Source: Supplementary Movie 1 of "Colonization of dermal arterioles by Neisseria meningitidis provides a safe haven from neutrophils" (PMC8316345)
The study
The authors graft human skin onto immunodeficient SCID/Beige mice, so that human dermal vessels join the mouse circulation and carry mouse blood. They infect the mice intravenously with N. meningitidis and examine the infected vessels and the neutrophil response, partly by intravital spinning-disk confocal microscopy in anaesthetised mice.

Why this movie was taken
It is part of the basic description of the infection model, with wild-type bacteria (about 10^7 CFU into the tail vein). Green: iRFP-expressing N. meningitidis. Grey: human endothelium (UEA-1 lectin). Red: mouse endothelium (anti-mouse CD31). A title card with the colour key comes first. The time-lapse is shown as maximum intensity z-projections, followed by a 3D rendering of the 6 h post-infection time point. For early infection the methods give one z-stack every 15 or 30 min for 4 to 6 h; the exact interval here is not stated. Clock format hh:min:sec. Scale bar 50 µm.

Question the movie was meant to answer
Where are the bacteria found relative to the human and mouse vessels, and how do their amount and distribution change, if at all, over the first hours after injection?

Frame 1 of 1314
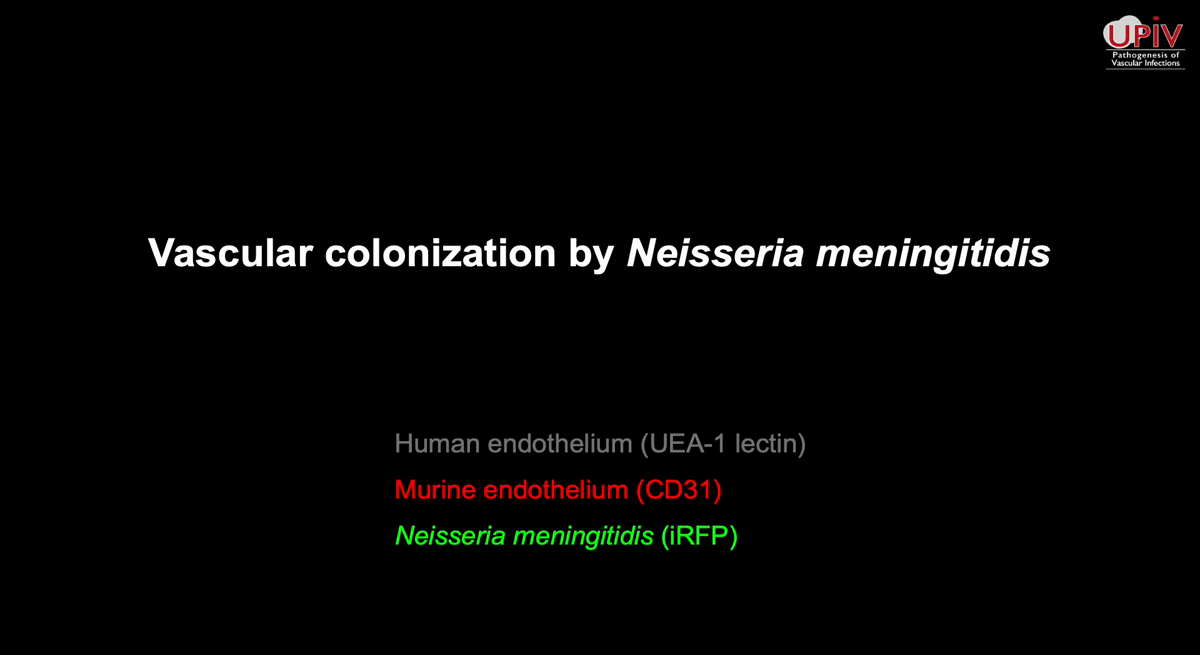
The system is a human skin graft on a SCID/Beige mouse, where human dermal vessels have joined mouse vessels and carry mouse blood, so both endothelia meet the same circulating bacteria. UEA-1 lectin binds fucosylated glycans on human endothelial cells, anti-CD31 marks the mouse endothelium, and iRFP reports *Neisseria meningitidis*. SCID/Beige mice lack T and B cells and have poor NK function, so they tolerate the graft but keep neutrophils and macrophages.

In other work, meningococci attach to human endothelium through type IV pili, which engage receptors such as CD147, and adherent bacteria then multiply into aggregates held together by the same pili. Low shear, as in capillaries and venules, favours the first attachment. Because these interactions are largely human-specific, mouse vessels in the same tissue act as an internal control. The movie therefore tests whether bacteria settle on one endothelium or both, and whether their load grows, spreads or is cleared over the first hours. Growth could come from division in place or from continued capture out of the blood, which are hard to separate at 15 to 30 min intervals.

This frame is only the title card with the marker key, so it shows no vessels or bacteria, and the state of infection cannot yet be judged.

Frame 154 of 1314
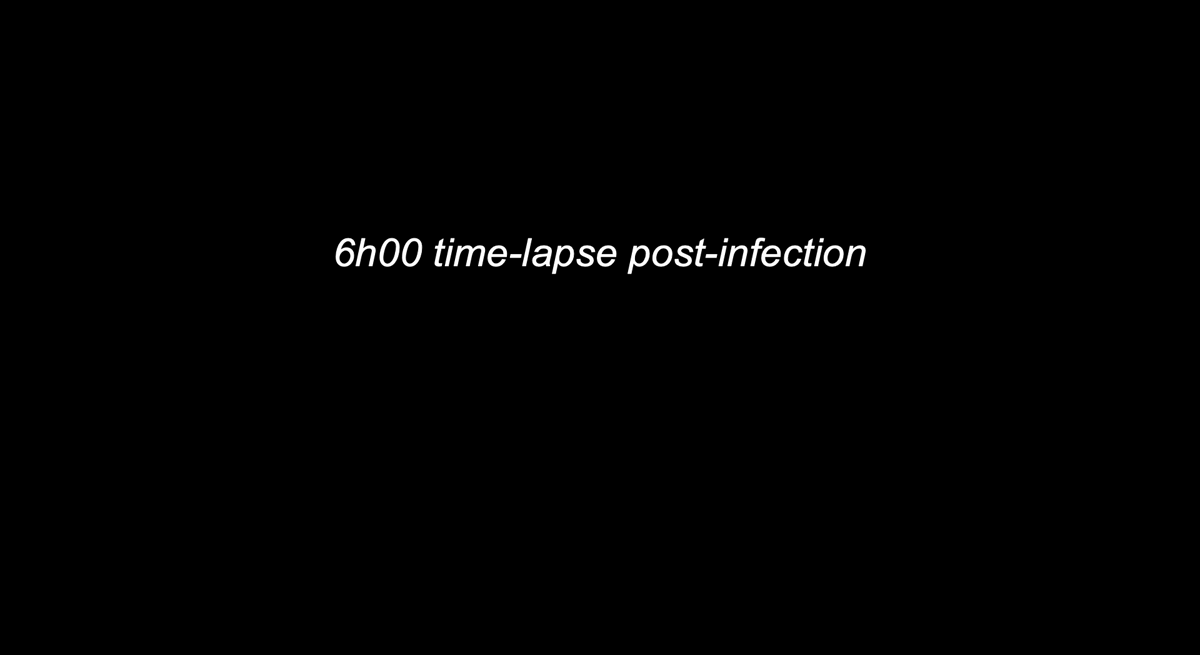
The infection itself is still out of view: this second card announces a time-lapse covering 6 h after injection, so no vessel or bacterium can be assessed yet.

The window matters for what the bacteria could do. In rich culture meningococci divide roughly every 30 to 60 min, so a cell that attached early could in principle leave tens to thousands of descendants within 6 h. In other work on human skin grafts, microcolonies on the vessel wall enlarged even faster than colonies on agar, doubling in about 20 min, probably because division is helped by fusion of colonies and further adhesion [PMC12711198]. Division in place should make existing bacterial foci enlarge, whereas continued capture from the blood should add new foci at separate sites. Six hours is also long enough for endothelium to begin an inflammatory response and for neutrophils to be recruited, but neutrophils carry no marker here, so clearance could be inferred only from loss of iRFP signal.

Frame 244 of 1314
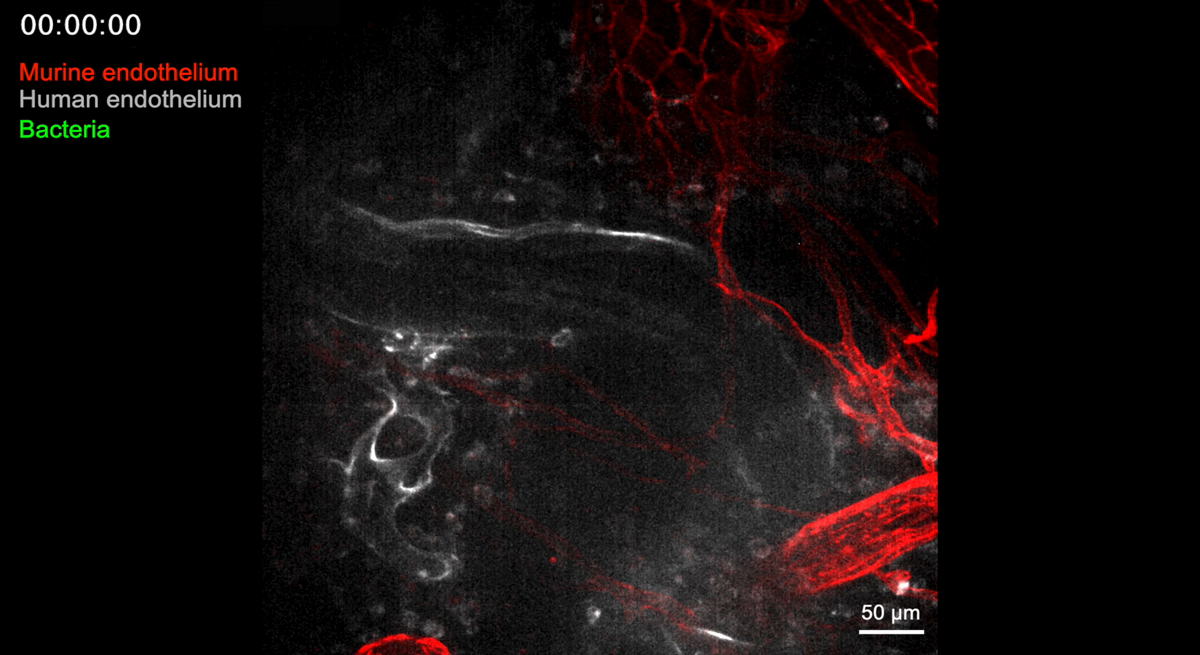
The graft is at its baseline, with both vascular beds present and no iRFP signal detectable on either endothelium, so stable bacterial foci have not yet formed at the 00:00:00 clock. UEA-1 outlines a tortuous human microvessel and two long, roughly parallel lines about 80 µm apart, probably opposite walls of one wide human vessel. CD31 marks mouse vessels infiltrating the same dermis: thin branches running close to human segments, and a wide vessel whose lengthwise junctions suggest endothelial cells elongated along flow. The polygonal mesh is probably cell borders in a broad, thin-walled mouse vessel, though a capillary plexus is possible.

The absence of signal does not mean sterile blood. About 10^7 CFU diluted in roughly 2 ml gives only a few bacteria per nanolitre, and circulating cells move too fast to register. Faint UEA-1-positive round bodies outside vessels are probably non-endothelial cells or background. Later iRFP foci can be judged against this clean start.

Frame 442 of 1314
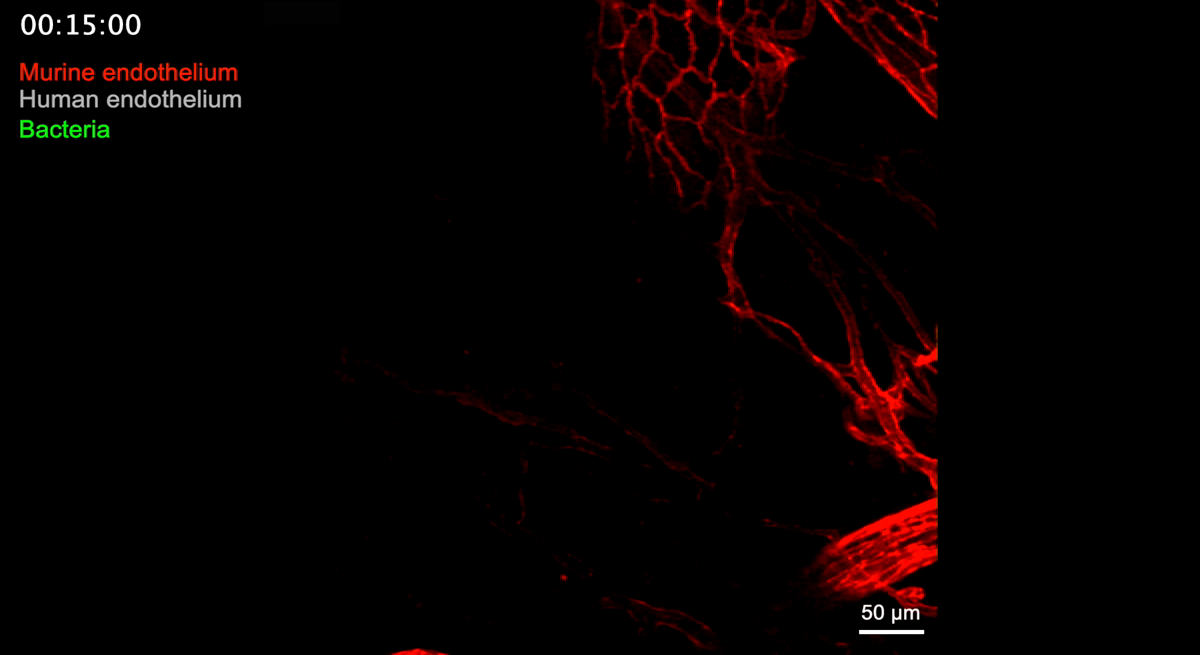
Fifteen minutes after the first stack, *N. meningitidis* has still formed no detectable focus on either endothelium, with no iRFP signal along the mouse branches or within the human vessel's course. Attachment is therefore rare here or limited to bacteria too few and dim to register. This is less than one expected division, so the first visible foci would have to come mainly from capture out of the blood.

The authors' tracing supports the earlier reading of one wide human vessel: it runs about 80 µm across, bends sharply, then curves toward the wide mouse vessel. The two may connect there, which would bring mouse blood into the graft, but no junction is shown. UEA-1 was faded out at the zero clock, so its disappearance does not mean endothelial loss.

The mouse network keeps its architecture. Its sharper CD31 probably reflects focus or display, and the polygonal mesh could still be cell borders or a capillary plexus.

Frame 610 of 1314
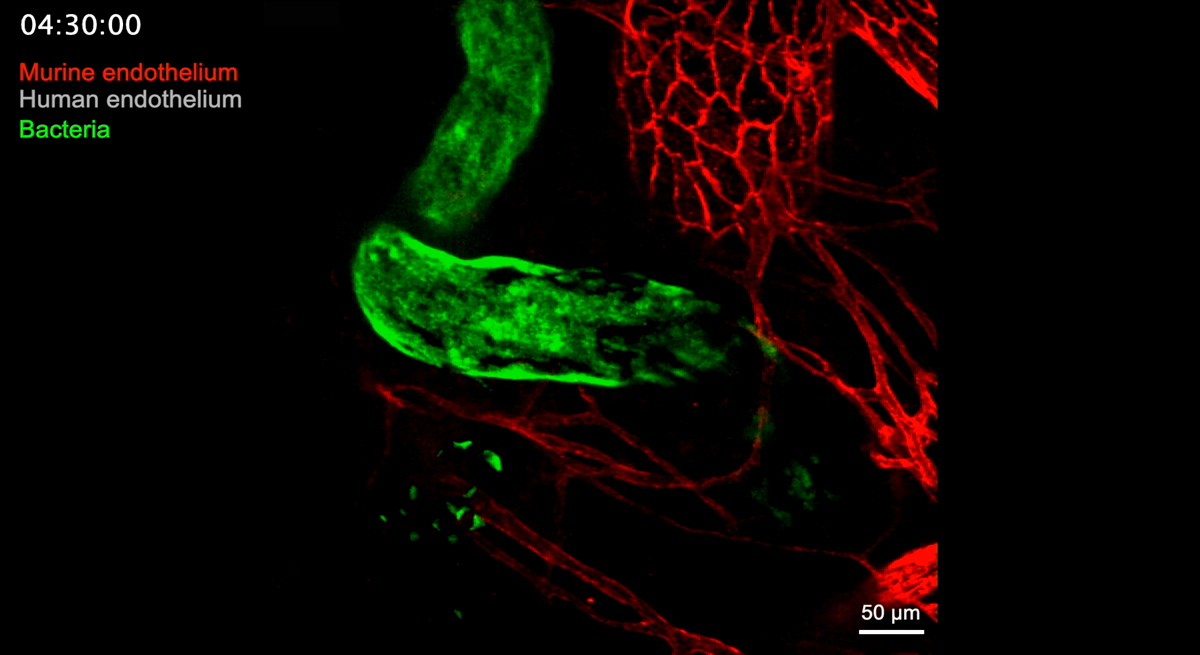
*N. meningitidis* has colonised the wide human vessel and nearly lined both limbs around its sharp bend, while mouse vessels gain no foci of their own, although the same blood probably reaches both. Attachment came first: one bright iRFP speck and a few faint ones at 00:30 became about a dozen foci by 01:30 and about 40 by 02:15, so capture from blood seeded many sites. Growth overlapped with capture. From 01:15 to 03:00, individual foci enlarged about 1.5-fold every 15 min and held most of the iRFP area, doubling in roughly 25 min, much as in other graft vessels [PMC12711198]. This points to division in place, probably aided by aggregation and reseeding. Foci then merged into plaques, many lying lengthwise, perhaps because flow spreads progeny downstream.

By 04:00 the imaged depth had shifted off the nearest wall, and iRFP lined both sides of the near limb around a dark interior. The bacteria therefore coated the wall without filling the lumen there. The mouse mesh opened the same way, favouring cell borders around a wide vessel.

From about 02:00 bacteria also settled along the tortuous human microvessel outlined earlier by UEA-1, reaching about a dozen small clusters. Foci on the vessel's downcurving part overlap mouse branches only in projection, and cover there is still sparse.

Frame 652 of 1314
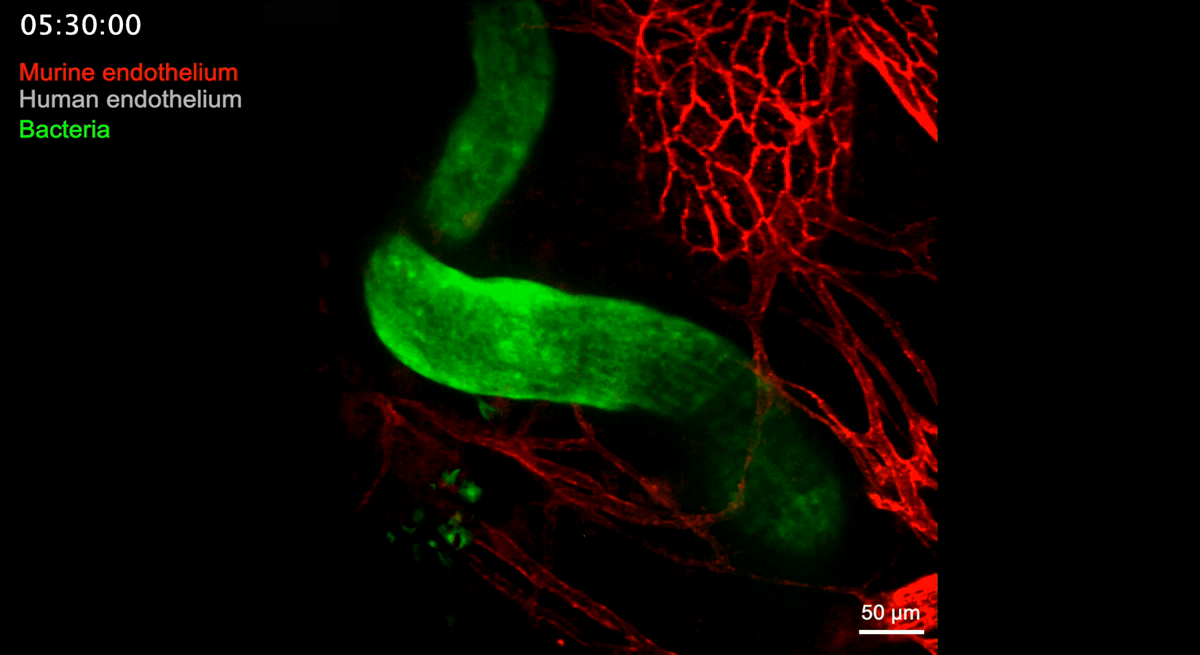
*N. meningitidis* has completed its visible cover of the wide human vessel: the gaps between plaques on both limbs around the sharp bend closed by 05:00, and the iRFP signal then filled in along the downcurving part by 05:30. Division within plaques, plus reseeding by detached bacteria, probably covered the remaining bare wall. The downcurving part had carried separate foci since about 02:00 to 02:30, so its filling is later growth from sites already seeded, not a sudden arrival. Its foci faded at 04:45 and returned at 05:00, when the field also jumped by about 20 µm, so a shift in imaged depth explains part of the apparent speed. The more even signal at 05:30 could mean bacteria packing the lumen that had been open at 04:00, or simply blur, since this projection cannot separate wall from lumen.

The thin mouse branch merely crosses the downcurving part in projection, and mouse vessels gain no foci of their own, so selectivity holds. The separate small clusters along the tortuous human microvessel persist without clear expansion over this hour, and nothing shows net clearance.

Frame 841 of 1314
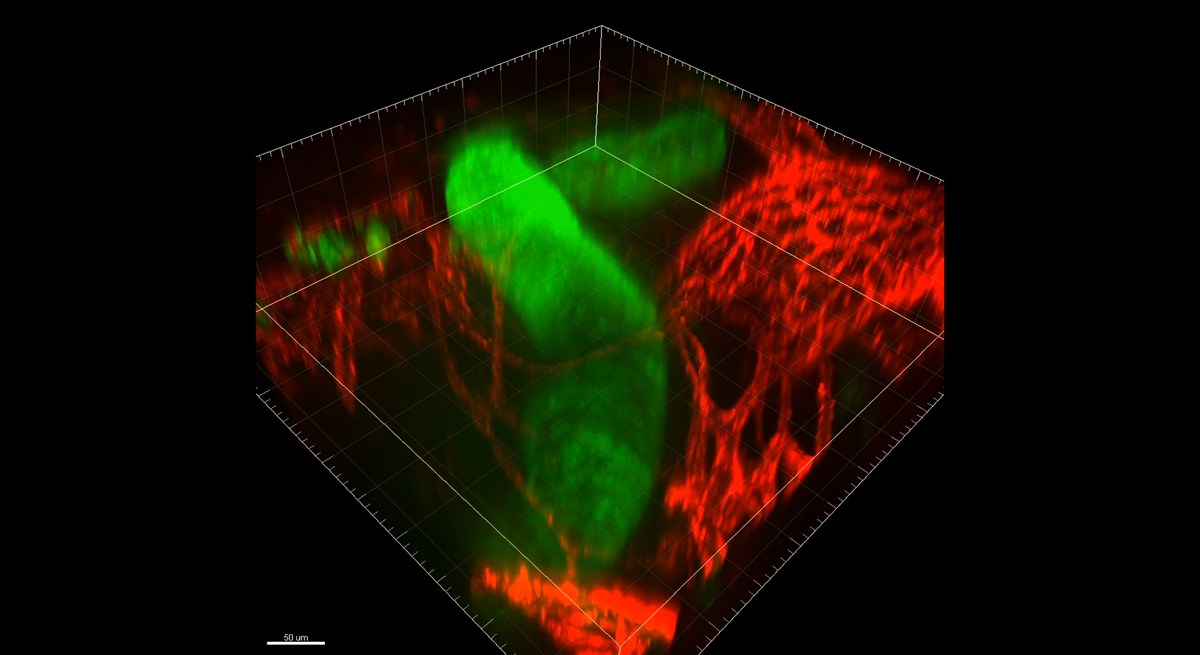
*N. meningitidis* is probably still accumulating at 6 h within the already colonised human vessels, although brightness alone is a weak measure of how much. Between 05:30 and 06:00 iRFP rose at least 1.7-fold beside the bend, where it is clipped, and about twofold in the downcurving part; all segments had brightened together by 05:45, so a change of gain or depth cannot be excluded. Half an hour allows about one doubling, so growth plus trapping of detached bacteria in aggregates could explain the rise, but whether the lumen is plugged stays hidden. Clusters in the tortuous human microvessel also roughly doubled in area and began to fuse into patches 10 to 20 µm across, though brighter display would enlarge them too. Fine oblique bands farther along may be bacteria following the contours of the wall.

The 3D rendering confirms that bacteria occupy a tube separate from the mouse vessels, with the thin mouse branch passing across its outside. The mouse mesh forms a broad curved sheet, again favouring cell borders on a wide vessel over a capillary plexus.

A gap now separates the limbs at the sharp bend, where iRFP was continuous at 05:00 and 05:45. The far limb dims as well, so a depth shift is more likely than bacterial loss.

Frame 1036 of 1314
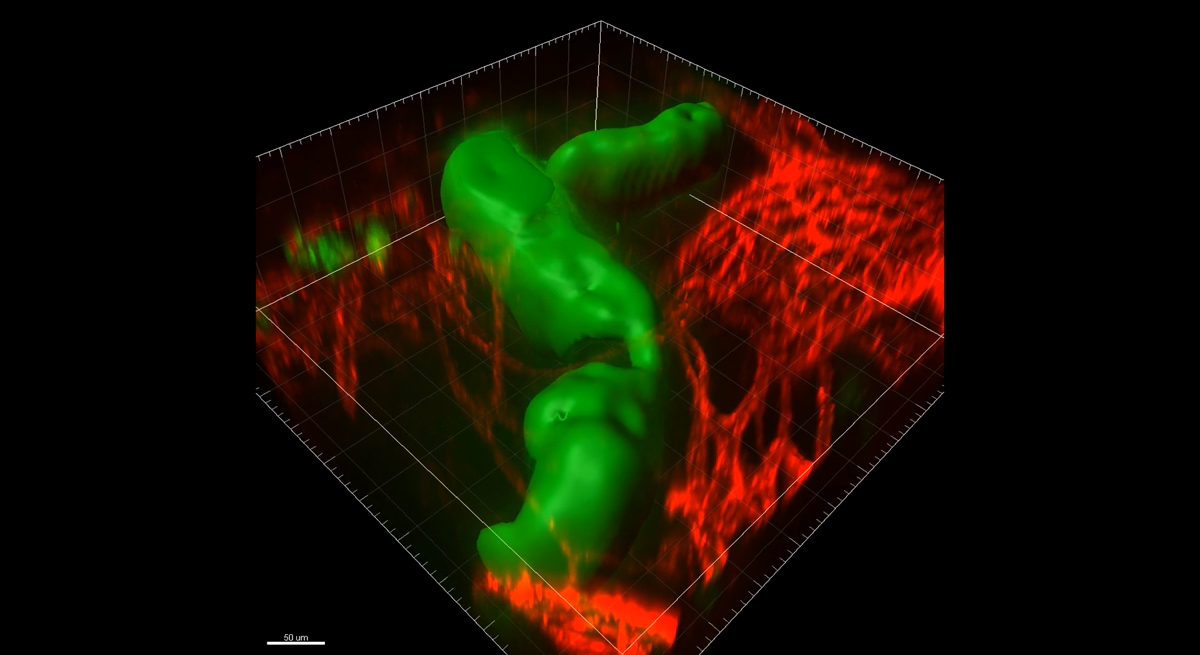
*N. meningitidis* shows no new growth or loss here: this is still the 6 h infection, now with a surface drawn progressively along the iRFP signal. The surface traces the infection as a winding tube as wide as the human vessel, separate from the mouse network, supporting colonisation that follows one vessel rather than spreading through the dermis.

Midway, where the thin mouse branch crosses, the traced mass narrows to a bridge along one side. The iRFP signal was already dim there, so bacteria may be sparser, but the vessel may also leave the imaged depth or fall below the surface threshold; a constricted vessel is not shown. A closed surface cannot show whether bacteria fill the lumen or coat the wall, so blocked flow remains unproven. The small clusters beside mouse branches are left untraced.

The regular ribs on the far limb suggest that the oblique bands I linked to wall contours are probably z-slice spacing.

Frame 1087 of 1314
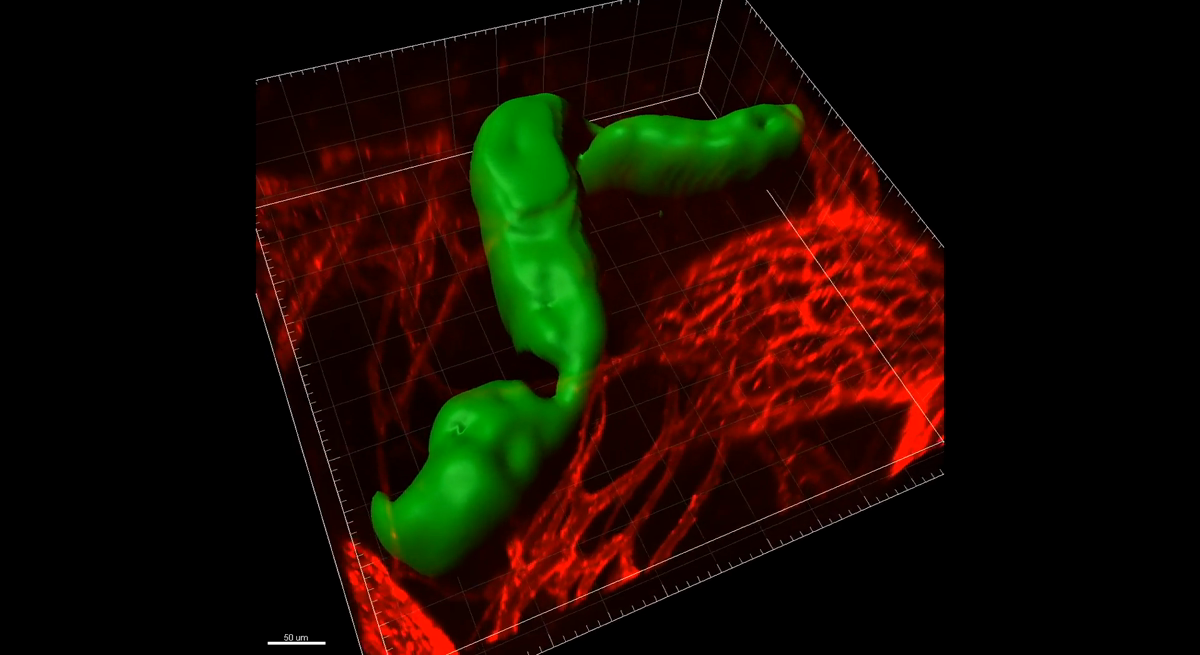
*N. meningitidis* neither grew nor was cleared here: this is still the 6 h volume, turned to a new angle. The small clusters beside the mouse branches vanish only because the raw iRFP signal was switched off, leaving the traced surface, so their loss is not bacterial killing.

The new angle shows that the narrow bridge midway is real in the traced mass, since it stays thin and one-sided while a mouse branch passes across it. Bacteria there probably coat one side densely enough to be traced, though signal lost with depth could look the same. The far limb now appears separated from the near limb at the sharp bend by ragged edges, which supports the earlier gap; whether the lumen continues there needs the UEA-1 signal.

The mouse mesh now reads as a domed sheet of polygons roughly 20 to 30 µm long, a plausible size for endothelial cells, strengthening the wide-vessel reading. Thin mouse branches run from beside it past the colonised human vessel without any traced bacteria of their own.

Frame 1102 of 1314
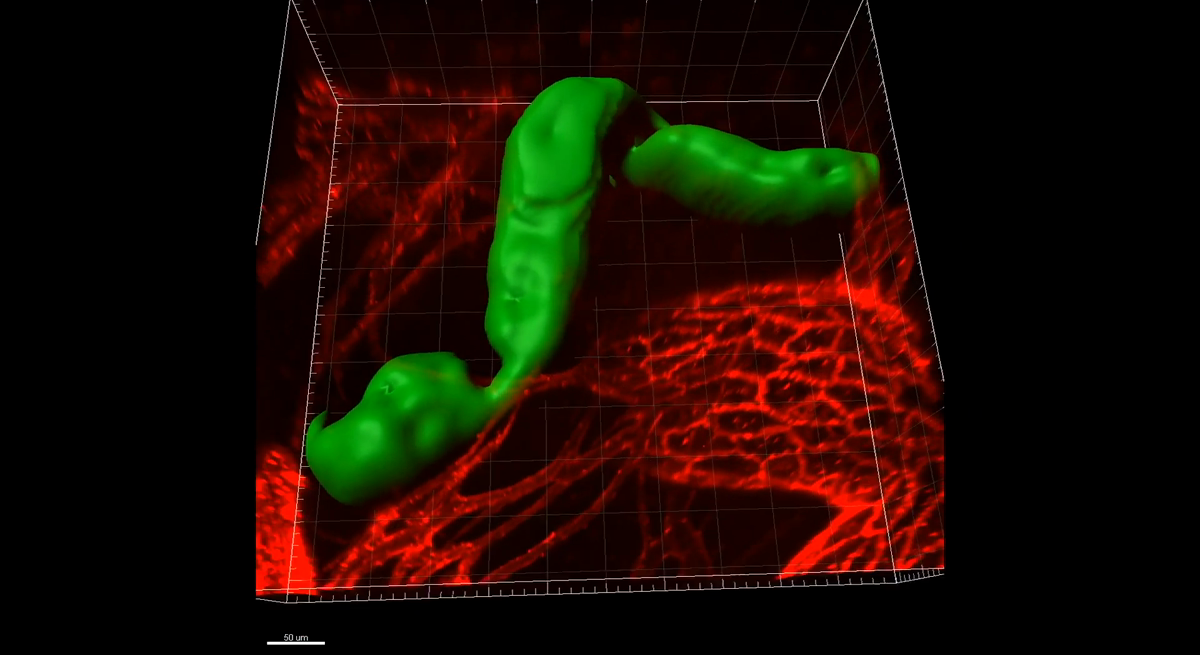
*N. meningitidis* neither grew nor was cleared here: this is the same 6 h volume turning, so the apparent shortening and bending of the traced mass is perspective.

The new angle exposes a dark, concave face where the near limb rounds the sharp bend, with a thin spur from the far limb reaching back along the outer curve. Dense bacteria there probably form a partial shell against the wall rather than a solid plug, although signal lost with depth and the surface threshold could also hollow out the trace. This narrows the gap I described, making continuity of the vessel around the bend more plausible but still unproven without UEA-1.

The narrow bridge persists beside the crossing mouse branch. That branch may press on the human vessel or merely pass close to it; neither is resolved. The wide mouse vessel keeps its mesh of cell borders, with no traced bacteria on it.

